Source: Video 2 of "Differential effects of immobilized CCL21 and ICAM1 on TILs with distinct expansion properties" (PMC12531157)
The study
The authors expand tumor-infiltrating lymphocytes (TILs) from patients' tumors, on plain culture plastic or on surfaces coated with the chemokine CCL21 and the adhesion protein ICAM1, and examine the cells' growth, phenotype and function.

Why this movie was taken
It is part of a co-culture assay. Melanoma cells were labelled with CFSE (green) and left 4 h to adhere, 20,000 per well. TILs from the same tumor (T443, classed as low-expanding) had been grown for 14 days with feeder cells on uncoated surfaces; they were added unlabelled at three per melanoma cell. Propidium iodide in the medium (taken to be the orange-red signal) marks dead cells of any type. Grey is oblique-illumination transmitted light. Single panel, 20x objective, scale bar 50 µm. Methods give 5 min intervals for 48 h, while the assay is described as 72 h; no clock is printed, so the exact span is unsure. Companion movies show melanoma cells alone and TILs from coated surfaces.

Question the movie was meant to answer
What happens to the melanoma cells and TILs over time when cultured together?

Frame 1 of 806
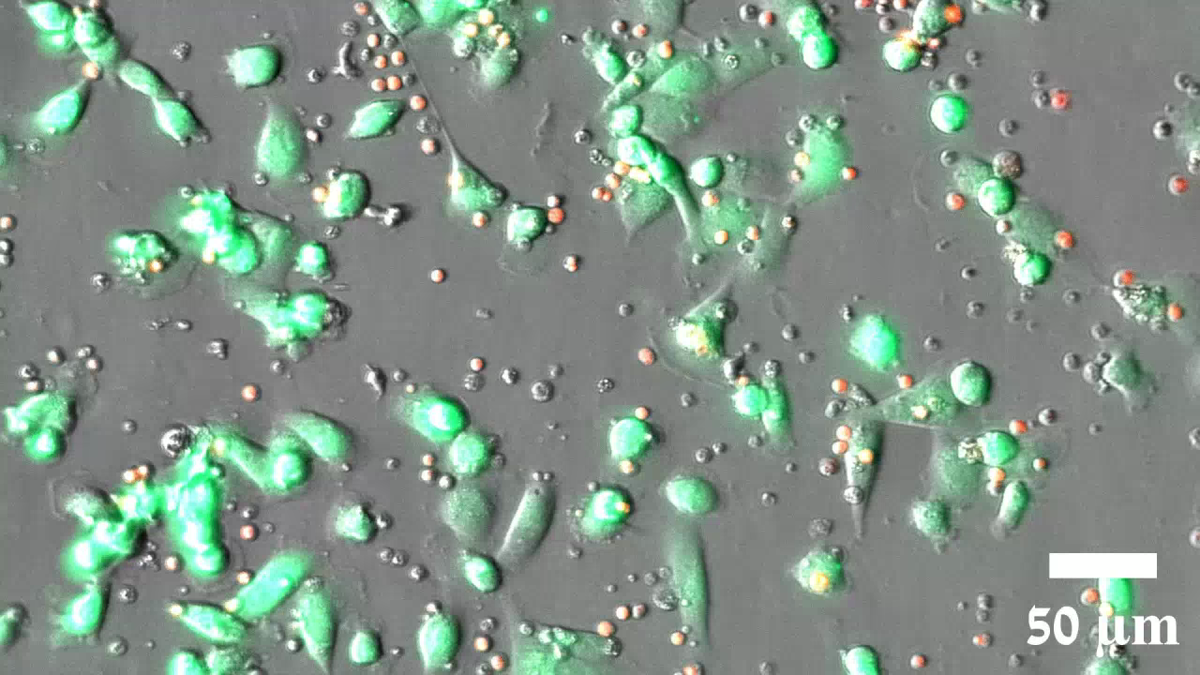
The system pits a patient's melanoma cells against T cells grown from the same tumor. CFSE is bound covalently to proteins inside the melanoma cells, so it marks them as targets; it halves with each division and leaks out if a cell lyses. TILs are known to crawl over such cells and, if their receptors recognise tumor peptide on MHC, to form a synapse and kill with perforin and granzymes or Fas ligand. Propidium iodide enters only once a membrane fails, so it reports late death in either population. The experiment probes whether these low-expanding, uncoated-grown TILs can find, hold and kill their targets.

At the start, most melanoma cells exclude propidium iodide and have attached: some are spread or spindle-shaped, while others remain round or clumped, as expected a few hours after plating. A few are already granular and ragged, so not all are healthy. The small unlabelled cells, about 6-8 µm across, are mostly round and scattered, some touching melanoma cells. Many of these small cells are already propidium iodide-positive; they are probably TILs that died during culture or handling, or leftover feeder cells, so the effective killer number may be below three per target. Contact alone does not yet show recognition.

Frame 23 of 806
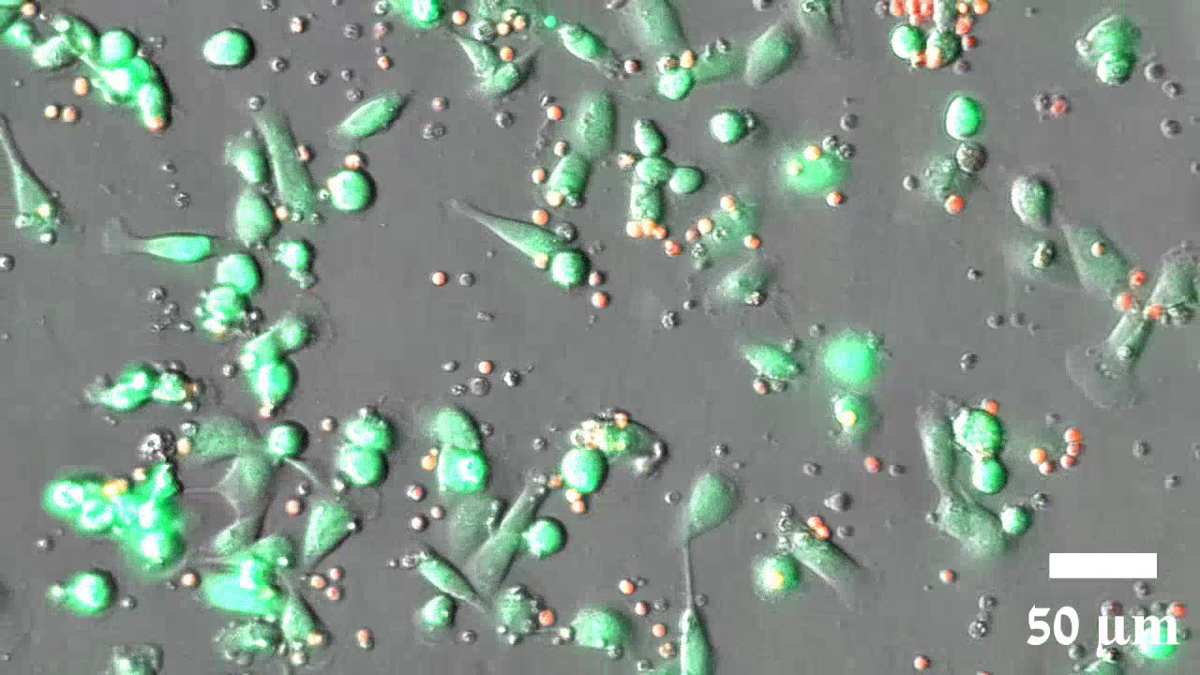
The melanoma cells are mainly establishing themselves on the surface and moving over it, with no clear wave of killing yet. Over about 110 min, if the 5 min interval holds, the two arms of the large clump draw together, as expected when cell-cell adhesion and cortical tension outcompete attachment to the plastic. Beside it, neighbouring cells flatten into thin sheets; their CFSE looks weaker probably because they are thinner, not because they have leaked dye. Elsewhere, a spindle-shaped cell advances roughly 20 µm with a tapering tail behind it, which fits front protrusion and rear contraction.

Many propidium iodide-positive small cells ride on or gather beside melanoma cells. Most isolated ones barely move, but one travels about 70 µm across open ground within an hour, touching no melanoma cell until it lodges on the tip of one and stays there. Dead cells cannot crawl, so loose ones probably drift with the medium until a melanoma cell catches them; this clustering is not evidence of TIL attack. Yellowish spots over some targets could be dead small cells lying on top. Most melanoma cells still exclude the dye, though early, pre-lytic injury would be missed.

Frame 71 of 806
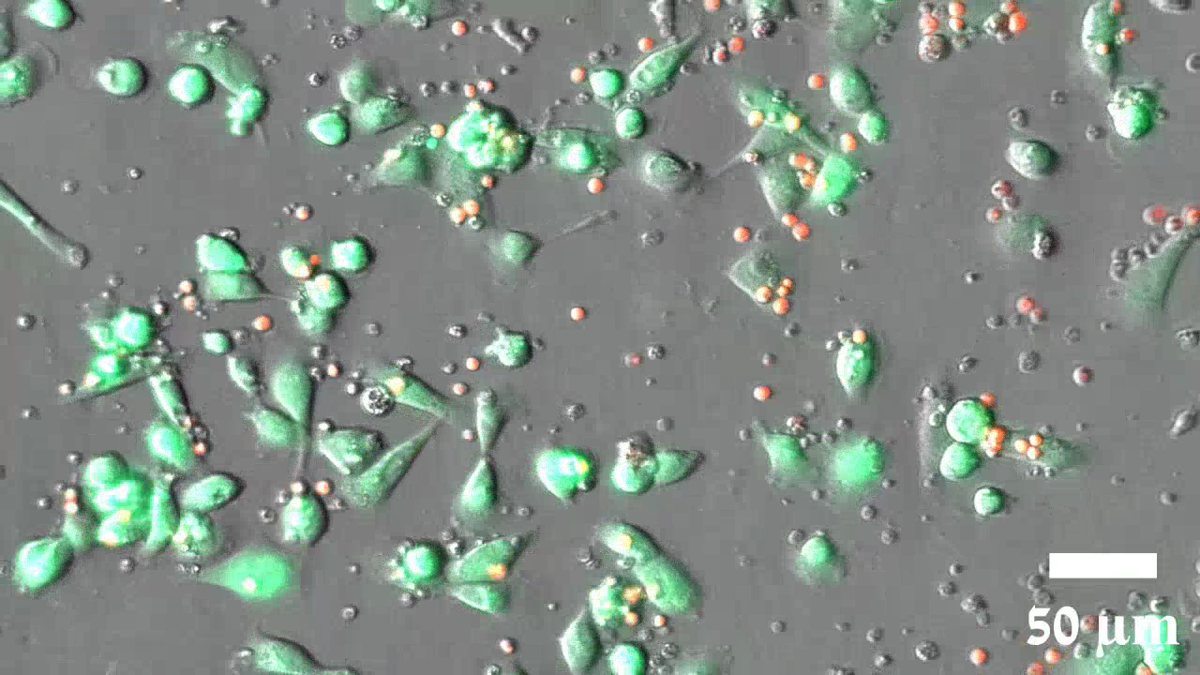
The melanoma cells stay alive and motile over these roughly 4 h, while a few live TILs now show themselves by crawling. Among the melanoma cells opposite the large clump, several unlabelled cells stretch to about 20 µm, change shape every 10 min and slip between targets, as migrating T cells do. One curls against a melanoma cell for about 10-20 min, then is gone; that target still holds CFSE at the end, so the contact looks like scanning rather than a kill. Most small cells stay round.

The large clump stays compact at first, then loosens into separable, partly spread cells; attachment and traction probably now outweigh cell-cell cohesion. A granular, CFSE-negative body beside the clump travels about 100 µm, briefly joined to it by a fine strand, probably towed by moving cells.

The dense group of propidium iodide-positive small cells on one melanoma cell disperses, and that cell is no longer among them; whether it moved off or detached is unclear. Elsewhere, melanoma cells gather into a new cluster carrying dead small cells. I see no wave of propidium iodide entry into melanoma cells, and CFSE is largely retained, so any killing so far is sparse or not yet lytic.

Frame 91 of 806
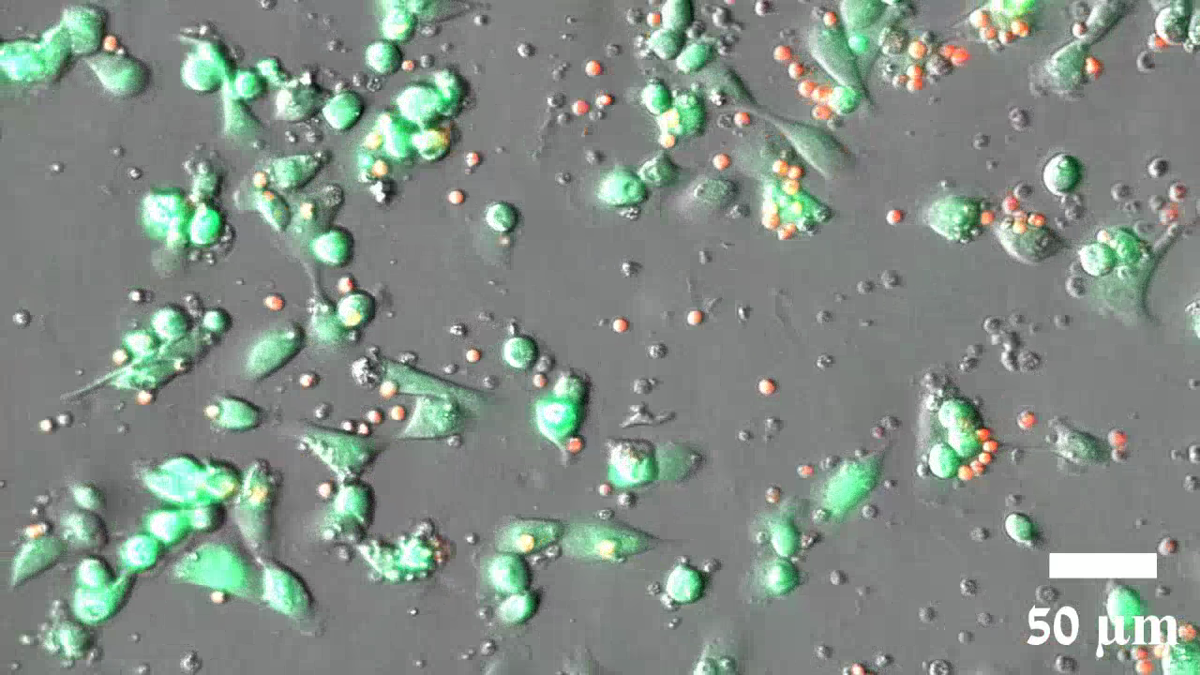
The melanoma cells keep breaking and remaking contacts over about 100 min (at 5 min per frame), so most remain mechanically active and CFSE-retaining. The large clump loosens further into a chain of rounded cells and a few elongated neighbours. Near it, a long-tailed cell shortens and thickens into a compact spindle, suggesting its rear has detached and contracted.

Propidium iodide-positive small cells beside another cluster lie first along a thin neighbouring cell, then against the cluster's flank as that neighbour separates. This supports passive transport rather than attack.

An elongated, CFSE-negative cell emerges into open space and appears to shift tens of micrometres within about 20 min, a speed plausible for a polarised TIL, though its identity is uncertain. Most other unlabelled small cells stay round.

One melanoma cell below becomes knobbly late on, with small cells at its edge. Blebbing from injury is possible, but it still holds CFSE, and the dye-positive spots beside it may be dead small cells. Widespread lysis is still absent.

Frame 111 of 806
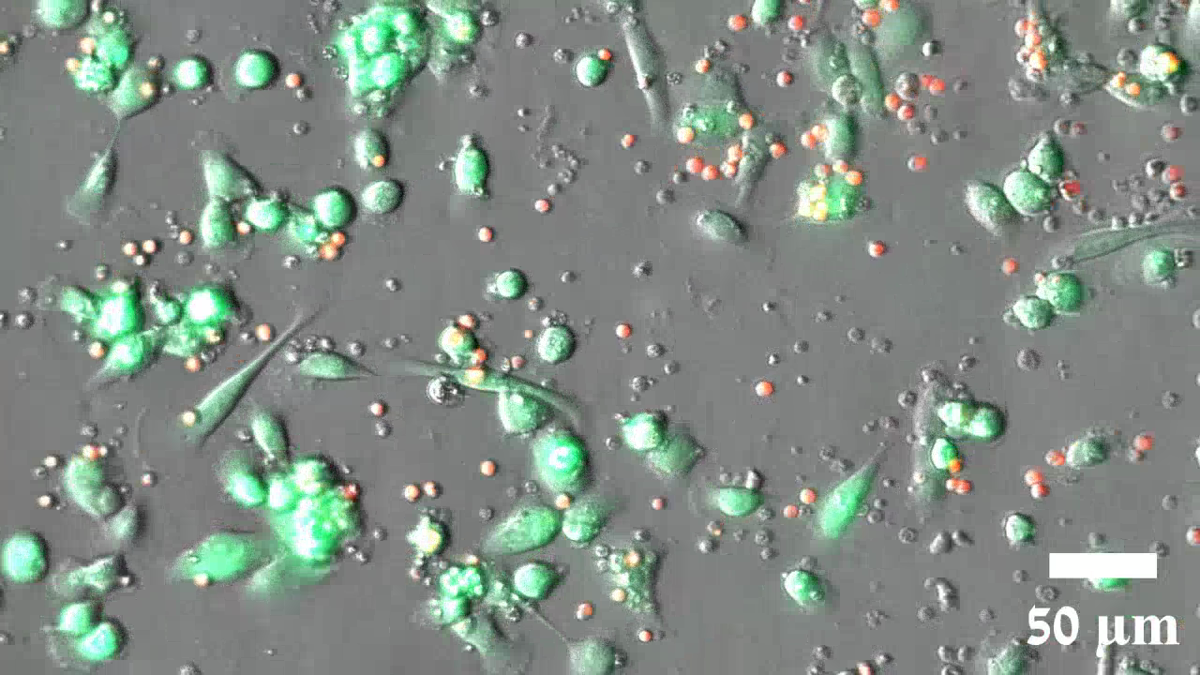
The melanoma cells are re-aggregating. The large clump draws its chain of rounded cells into a compact mass within about 35 min, then stays packed, so the earlier loosening was temporary: cohesion and traction keep trading dominance. Its CFSE brightens probably because cells are stacked and rounded, not because they gained dye.

Nearby, an oval melanoma cell polarises into a spindle, its body moving away from a lengthening tail. A propidium iodide-positive small cell sits on its leading end through the later frames, and the melanoma cell stays CFSE-positive and motile, again fitting passive carriage of a dead cell.

The melanoma cell that had become knobbly is still lobed about 100 min later and keeps its CFSE. A second one below turns rough and dim, with small cells and dye-positive spots on it. The clump also develops a bubbled surface. Sustained blebbing would suit early apoptosis, possibly TIL-induced, but adherent small cells could look similar. These are candidate injuries; widespread lysis is still absent.

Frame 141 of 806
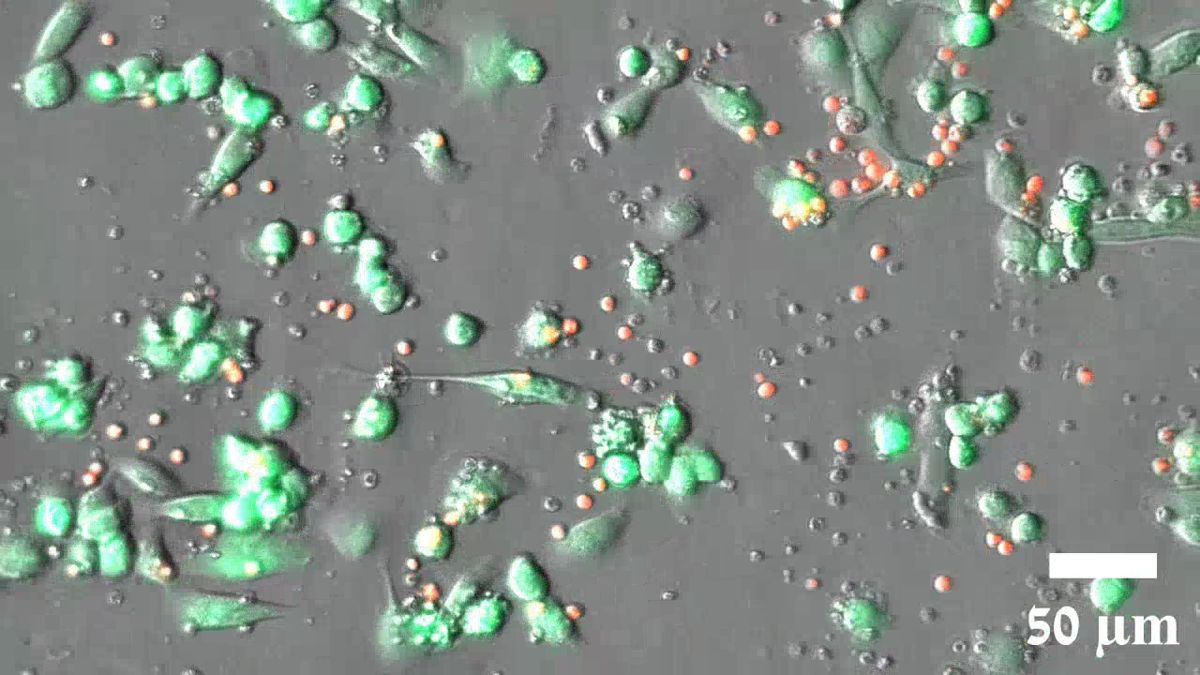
The melanoma cells go on trading partners and steering, still without visible lysis. One cell leaves its clump on a thinning bridge over about 75 min, then joins neighbours in a new cluster within about 25 min. The long-tailed spindle meets another cell with its rear, and its tail is then lost, probably detached and retracted. Another elongated cell first moves toward the granular CFSE-negative body, then shifts its cell body back along its own process, leaving that body on a thin tether. This looks like a polarity reversal, and supports towing by melanoma cells.

The rough, dim cell I listed as possibly injured crawls about 80 µm in 150 min, holding residual CFSE. That weakens the early-apoptosis reading; attached small cells probably explain much of its roughness.

A knobbly cell newly appears on a recently formed cluster, either blebbing or coated with TILs. No melanoma cell clearly fills with propidium iodide, so productive TIL killing remains unproven.

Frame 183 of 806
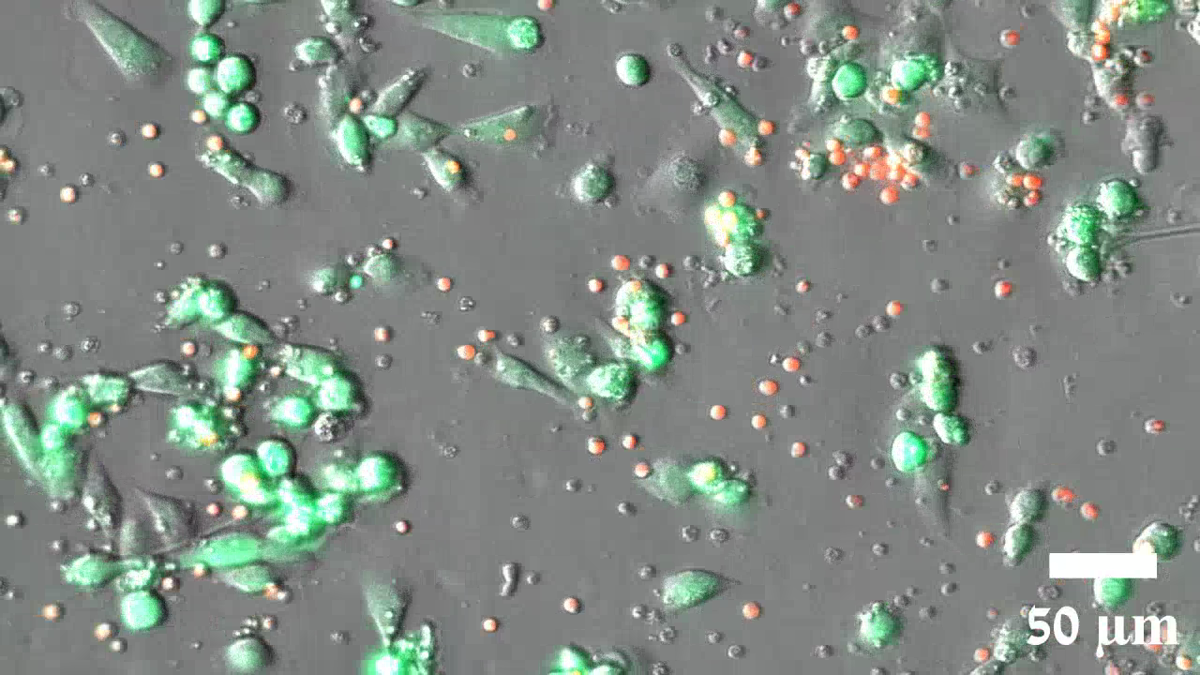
The melanoma cells on one side of the field link several separate clusters into a loose ring over roughly 3.5 h, so contact-making outpaces any visible loss of targets. One cell leaves a lower cluster trailing a long tail, rounds up and reaches the main clump within about 70 min, while a neighbouring spindle stays tied to that clump by a thin process. The granular CFSE-negative body moves from its elongated carrier to the edge of the ring, again fitting passive towing.

Knobbly surfaces now appear on more clusters. One such cell below the clump stays knobbly for over 2 h yet keeps its CFSE and excludes propidium iodide, so attached small cells or sustained blebbing both remain possible. A small, intensely CFSE-positive sphere between two cells could be a shed apoptotic fragment, but I cannot trace its origin.

Dead small cells collect into a tighter pile among melanoma cells. No melanoma cell clearly fills with propidium iodide, so lytic killing still looks rare or absent.

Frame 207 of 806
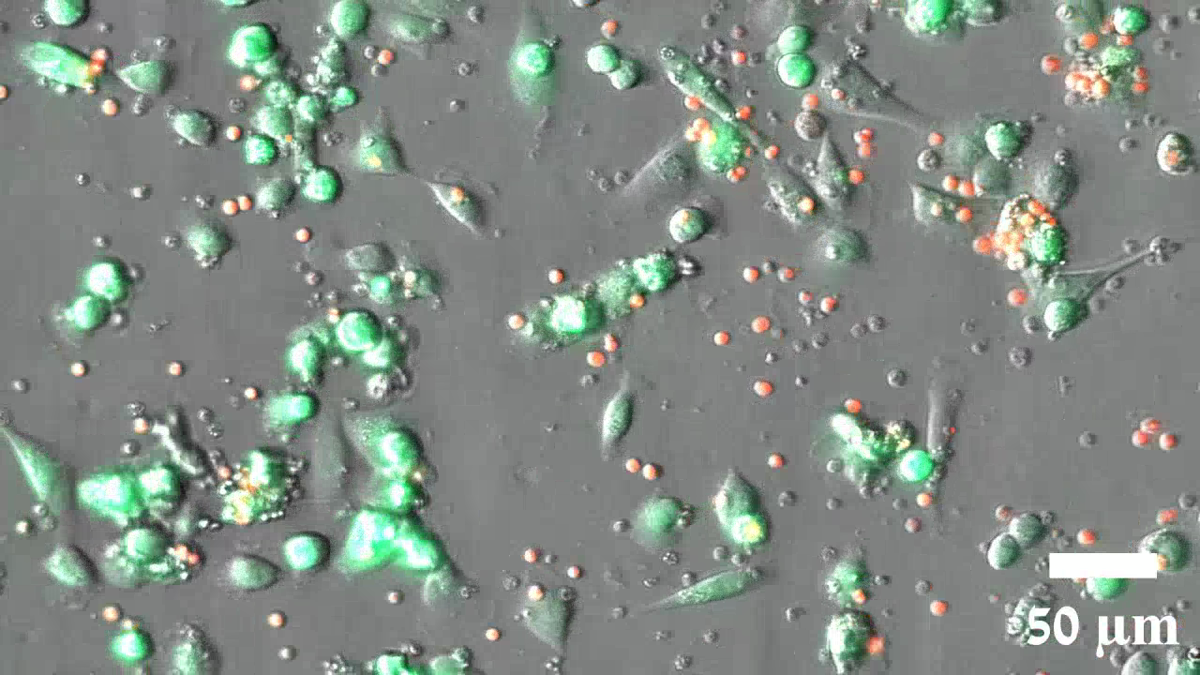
The melanoma cells break the loose ring apart over about 2 h, so its links were transient contacts rather than a stable tissue. The long cell bridging its lower side shortens, opening gaps, while the bright clump draws together and then spreads a thin sheet along its edge. A central cluster likewise splits in two and rejoins as a chain within the interval.

The strongest candidate for TIL attack is a knobbly cell inside the former ring. Unlabelled small cells fan out beside it, a second CFSE-positive cell, probably detached from the clump, joins it, and the pair packs together under a coat of small cells. The propidium iodide signal there stays patchy rather than filling a melanoma nucleus, so dead small cells on top remain likelier than lysis.

Elsewhere, the pile of dead small cells is drawn out and much of it ends up on another melanoma cell roughly 75 µm away, again fitting passive transport. Targets remain largely CFSE-retaining.

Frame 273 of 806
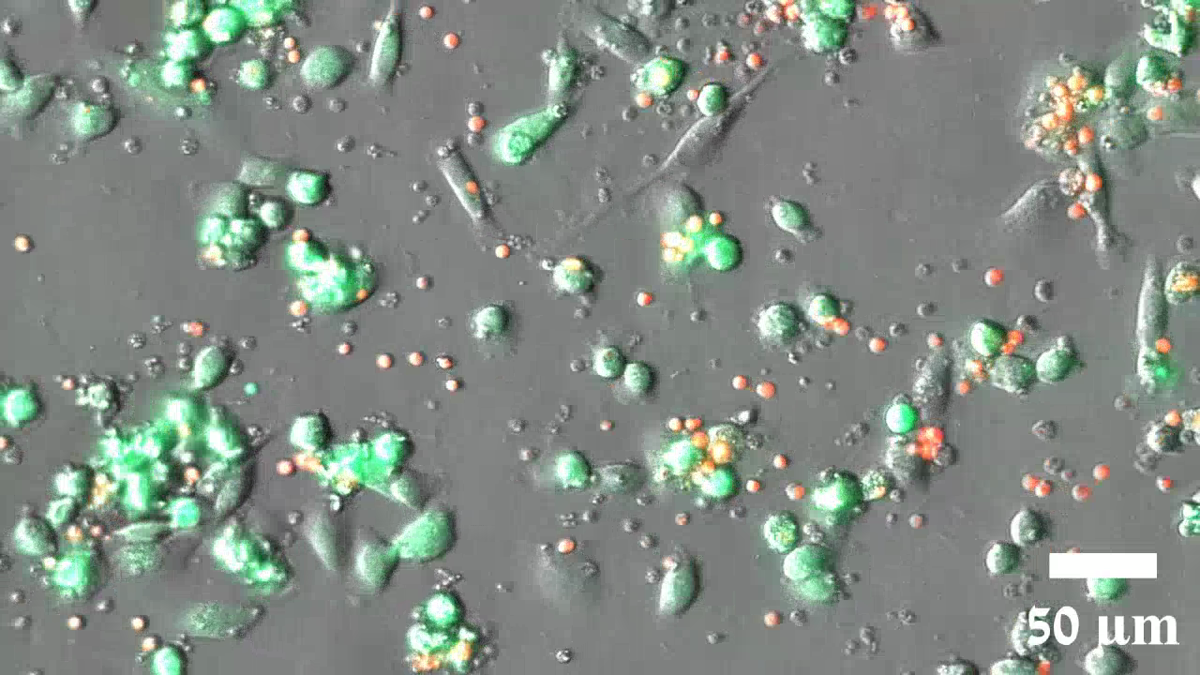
The melanoma cells keep shedding and re-forming clusters over about 5.5 h, but the cohesive aggregates persist and carry more small cells. The central chain contracts into a compact mass within about an hour, then probably travels about 90 µm as a group, picking up dead small cells.

Beside the former ring, the knobbly pair unravels. CFSE-positive cells separate, leaving a heap of mostly CFSE-negative small cells, some propidium iodide-positive, which later lies against a neighbouring cluster. This favours attached small cells over blebbing for much of that surface, though a lysed target beneath the heap is possible. The adjacent aggregate meanwhile becomes coated with small cells and enlarges, as expected if clusters trap them, or if living TILs home and hold on.

A roughly 5 µm CFSE-positive sphere crosses about 180 µm of open ground in the last 4.3 h. It stays smooth and round throughout, and for about 80 min a dead small cell travels roughly parallel to it, so drift of an apoptotic fragment explains it at least as well as a TIL carrying melanoma dye. An irregular, intense propidium iodide patch beside an elongated melanoma cell may be packed dead small cells or a dying target. Widespread target loss is still not evident.

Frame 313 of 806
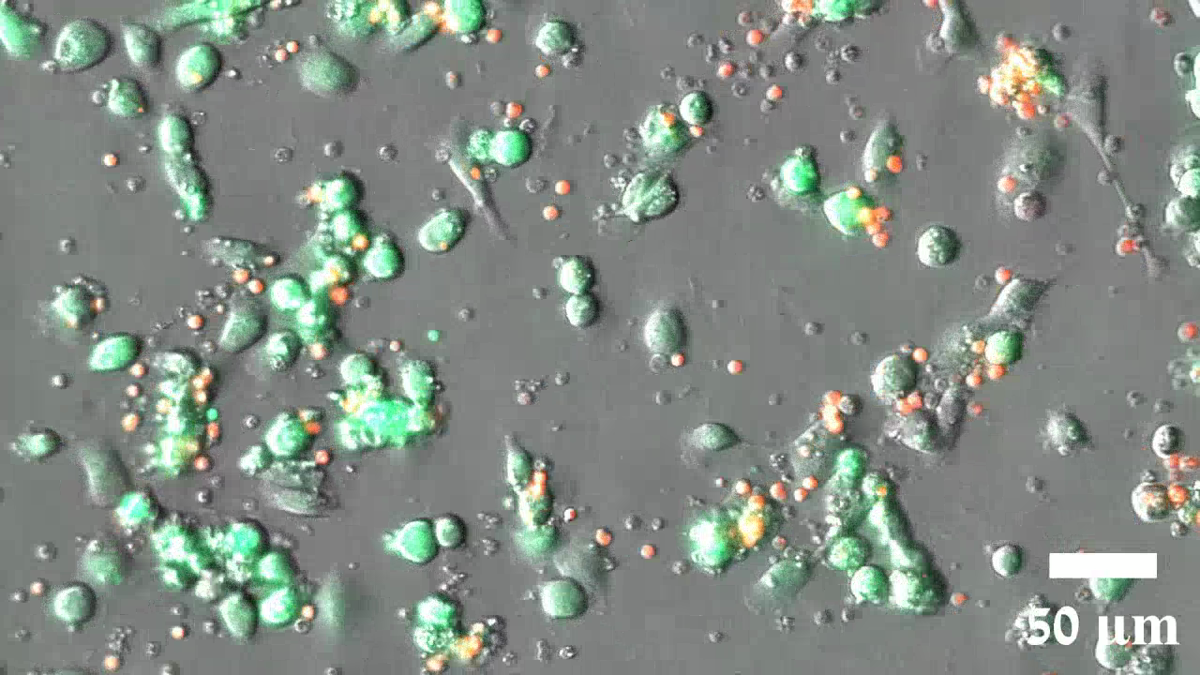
The melanoma cells keep remodelling their aggregates faster than TILs remove them. Over about 3.3 h, the large aggregate spreads, exposes many CFSE-negative small cells among its members, then splits into a compact lower clump and a column rimmed by small cells, many of them propidium iodide-positive. Just above, two clusters join into a chain; two clusters on the opposite side also join, so cohesion and traction still compete locally.

A bipolar cell over 100 µm long holds its shape for about 100 min, then withdraws its processes and becomes a granular ovoid. Contractile detachment, early rounding before division or injury could explain this; it excludes propidium iodide.

Two small CFSE-positive spheres now appear. One shifts some 80-90 µm, partly through open space; the other sits against a dead small cell for about an hour and ends beside the coated column. Both stay about 5 µm across, smooth and round, without the elongation a crawling TIL would be expected to show, so fragment and dye-carrying TIL remain equally open. That column is a candidate killing site, but no melanoma cell clearly fills with propidium iodide.

